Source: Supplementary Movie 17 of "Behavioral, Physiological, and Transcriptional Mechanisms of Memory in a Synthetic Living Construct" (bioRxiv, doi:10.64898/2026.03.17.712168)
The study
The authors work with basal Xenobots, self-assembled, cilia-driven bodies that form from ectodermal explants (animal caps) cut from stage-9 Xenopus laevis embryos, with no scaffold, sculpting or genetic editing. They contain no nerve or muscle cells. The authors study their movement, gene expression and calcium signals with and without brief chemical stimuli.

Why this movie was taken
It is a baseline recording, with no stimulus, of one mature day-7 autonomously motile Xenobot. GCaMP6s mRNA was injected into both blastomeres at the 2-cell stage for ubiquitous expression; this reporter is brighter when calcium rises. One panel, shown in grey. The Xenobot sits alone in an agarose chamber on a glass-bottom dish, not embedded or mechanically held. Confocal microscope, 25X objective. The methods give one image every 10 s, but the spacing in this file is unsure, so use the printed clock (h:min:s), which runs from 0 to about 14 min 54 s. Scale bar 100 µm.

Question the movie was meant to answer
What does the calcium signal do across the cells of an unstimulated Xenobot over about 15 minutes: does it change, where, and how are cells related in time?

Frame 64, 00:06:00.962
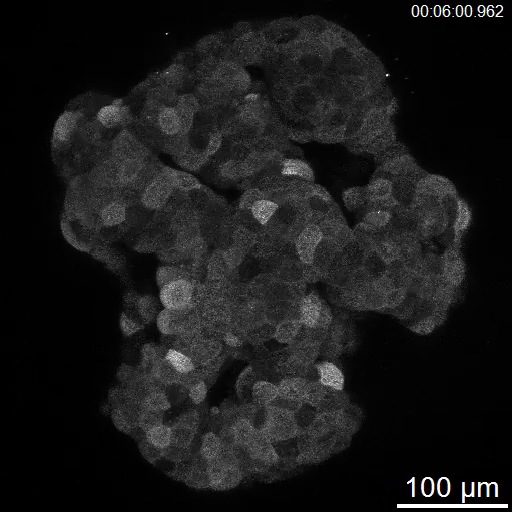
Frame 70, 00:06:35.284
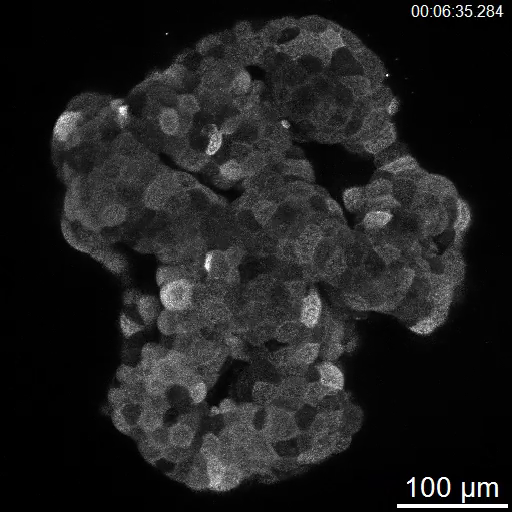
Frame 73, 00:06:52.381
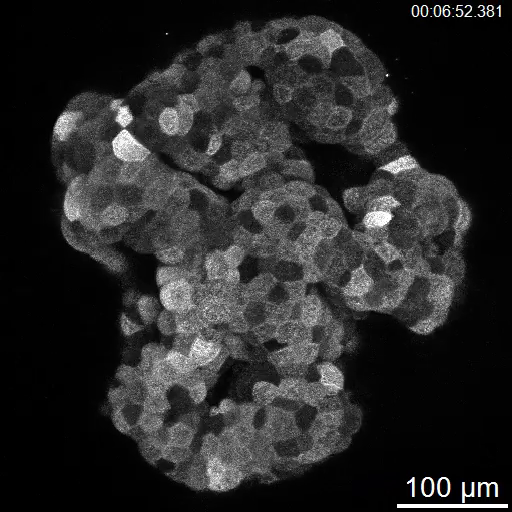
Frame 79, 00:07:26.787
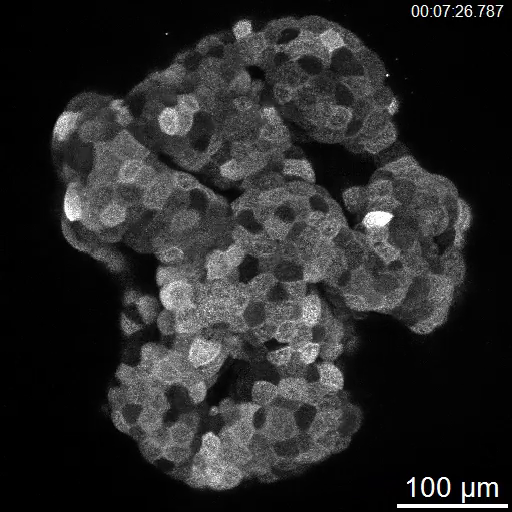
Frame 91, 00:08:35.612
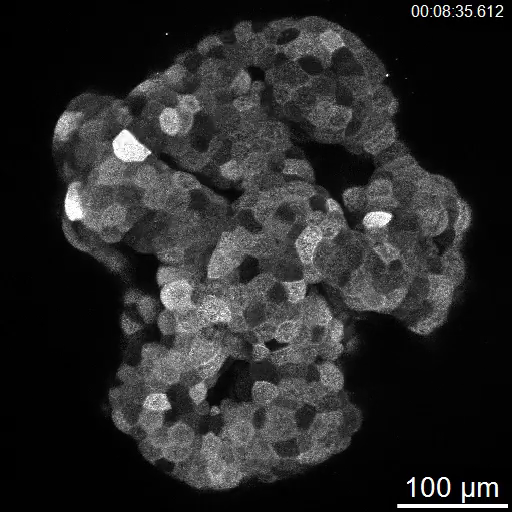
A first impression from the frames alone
Unstimulated Xenobot produces one body-wide calcium rise that begins near the margins. Seen: after six minutes of scattered single-cell transients, GCaMP6s rises along the outer margins of all lobes at 6:35 and across the core by 6:52, while cell positions stay fixed. The notes measured about 50% gain in the outermost 15 µm, against about 15% deeper than 50 µm, at the first sample. Known: epithelia can carry IP3 or ATP calcium waves, and bath or mechanical stimuli reach exposed cells first. Inference: spontaneous tissue-scale coordination without nerve or muscle is possible. A bath change, a disturbance of the chamber, or a response to laser exposure could give the same order, and the order rests on one 17 s step.

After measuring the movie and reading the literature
Real body-wide calcium rise, unproven margin-first start
In one unstimulated frog-skin Xenobot, calcium signal rose in 677 of 725 cell-sized patches within about a minute and stayed high for about six minutes, but the apparent start at the margins is mostly explained if each image is built from optical slices taken one after another, margins last.

What could not be tested comes first: no file gives the raw optical slices or their times, and none tests what set the event off. It is one event in one bot.

For six minutes this Xenobot shows sparse, separate calcium flashes. Then nearly the whole body brightens. Cell-sized patches more than 20% above baseline go from 55 of 725 at 6:18 to 412 at 6:35, 654 at 6:52 and 677 at 7:09. The mean stays high for about six minutes while slowly declining; recovery is incomplete, with 221 of 725 still raised at 14:37. Cells did not shift, gains differ between patches, and the noise slope did not rise. An isolated speck stayed steady at the rise, though a saturated speck beside the tissue and the nearby background rose slightly. The rise is real.

The margin-first start is visible but confounded. It rests on one image. The movie's last image lacks most margins, while its remaining core matches the previous image without shift (r=0.91). That is what an unfinished stack of slices, core first, would look like; three Movie 18 panels also end on nearly empty images. The Methods mention no stack, so this is inferred.

If margins are recorded last, a rise starting mid-stack would show there first even if all cells rose together. At 6:35, over half the final gain had been reached in 203 of 253 patches missing from the last image, against 25 of 258 present in it. Within 15 µm of an edge the counts are 136 of 154 against 2 of 20. So acquisition order explains most of the pattern. Against this, a depth trend remains (partial correlation -0.25), and the later fall shows a lag of 2 s (95% -3.5 to 7.5) where the onset shows 10.5 s. A true inward spread is not excluded.

None of six other unstimulated Xenobot panels, four post-stimulus panels or two embryo panels shows a comparable rise (at most 1.09 times); extract and ATP panels do. Slower, partial changes do occur in some panels.

The paper shows this bot before the event and plots one summary point per recording. The nearest work I opened reports a systemic rise after puncture in similar organoids. What may be new is a sudden rise without declared stimulus. Because the wells share a bath, a spontaneous cause is unproven. Slice times, single-plane imaging at 1 s and paired wells would decide.

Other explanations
1. True inward spread, or a bath signal reaching upper/exposed cells first (about 20%). For: residual depth trend; fall lag differs from onset lag. Against: 2 of 20 early segments among edge tissue that remains in the last image. Only one intermediate image exists, and slice height may itself track exposure, so not excluded.
2. Outside trigger: bath, vibration or a signal from a neighbour. For: wells open to one MMR bath (Fig. 5A); extract and ATP give body-wide rises. Against: no shift at onset, a weak test. Untested.
3. Spontaneous internal event through gap junctions or released ATP. For: no declared stimulus. Against: 0 of 6 other unstimulated Xenobot panels; no spreading front can be resolved. Untested.
4. Laser stress after six minutes of scanning. Partial recovery under continued imaging argues mildly against. Untested.
5. Focus or laser/gain change (under 5%). Against: fixed outlines, uneven gains, unchanged noise slope, steady speck. For: second speck and near background rose slightly.

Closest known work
Nearest: PMC11996219 (opened, passages). Six Xenopus epidermal organoids with GCaMP6s at 7 days, 20 min before and after puncture; systemic calcium activation after puncture, resolved over about 100 s in a kymograph. Same tissue, reporter and age. Different: injury-triggered. Left as possibly new: one sudden, roughly six-minute body-wide rise with no declared stimulus.

Others:
- PMC5317010 (opened, passages): fly wing discs, immediate uniform disc-wide GCaMP rise on adding extract, later waves. Known stimulus, other species.
- PMC12516192 (opened, passages): lysate, ATP and UTP contract Xenopus embryonic epithelium via P2RY2. A candidate bath signal; contraction, not calcium.
- PMC12274442 (opened, passages): asynchronous cell-autonomous 20 s transients in Xenopus skin. Resembles the sparse baseline only.
- PMC13185861 (opened, passages): calcium in implanted neural cells of neurobots, occasional synchrony.
- PMC8601605 (not opened): spikes to tissue-level waves in fly discs.
- PMC10918254 (not opened): wounding and epithelial excitability in Xenopus.

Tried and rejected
- Row-scan artefact: early-rise fraction barely depends on vertical position (rho 0.08).
- Drift/refocus at onset: at most 0.05 px.
- Uniform gain step: uneven gains, noise slope 4.46 to 4.18, steady isolated speck; the second speck and near background rose slightly.
- Duplicated frames: 67-75 hold three time points only.
- Offset lag as support for slice order: 2.0 s (95% -3.5 to 7.5), not supportive.
- A segmentation call failed in a check and was rerun in a check.
- Automatic loop detection in collages was unreliable; a check uses approximate first loops set by hand.

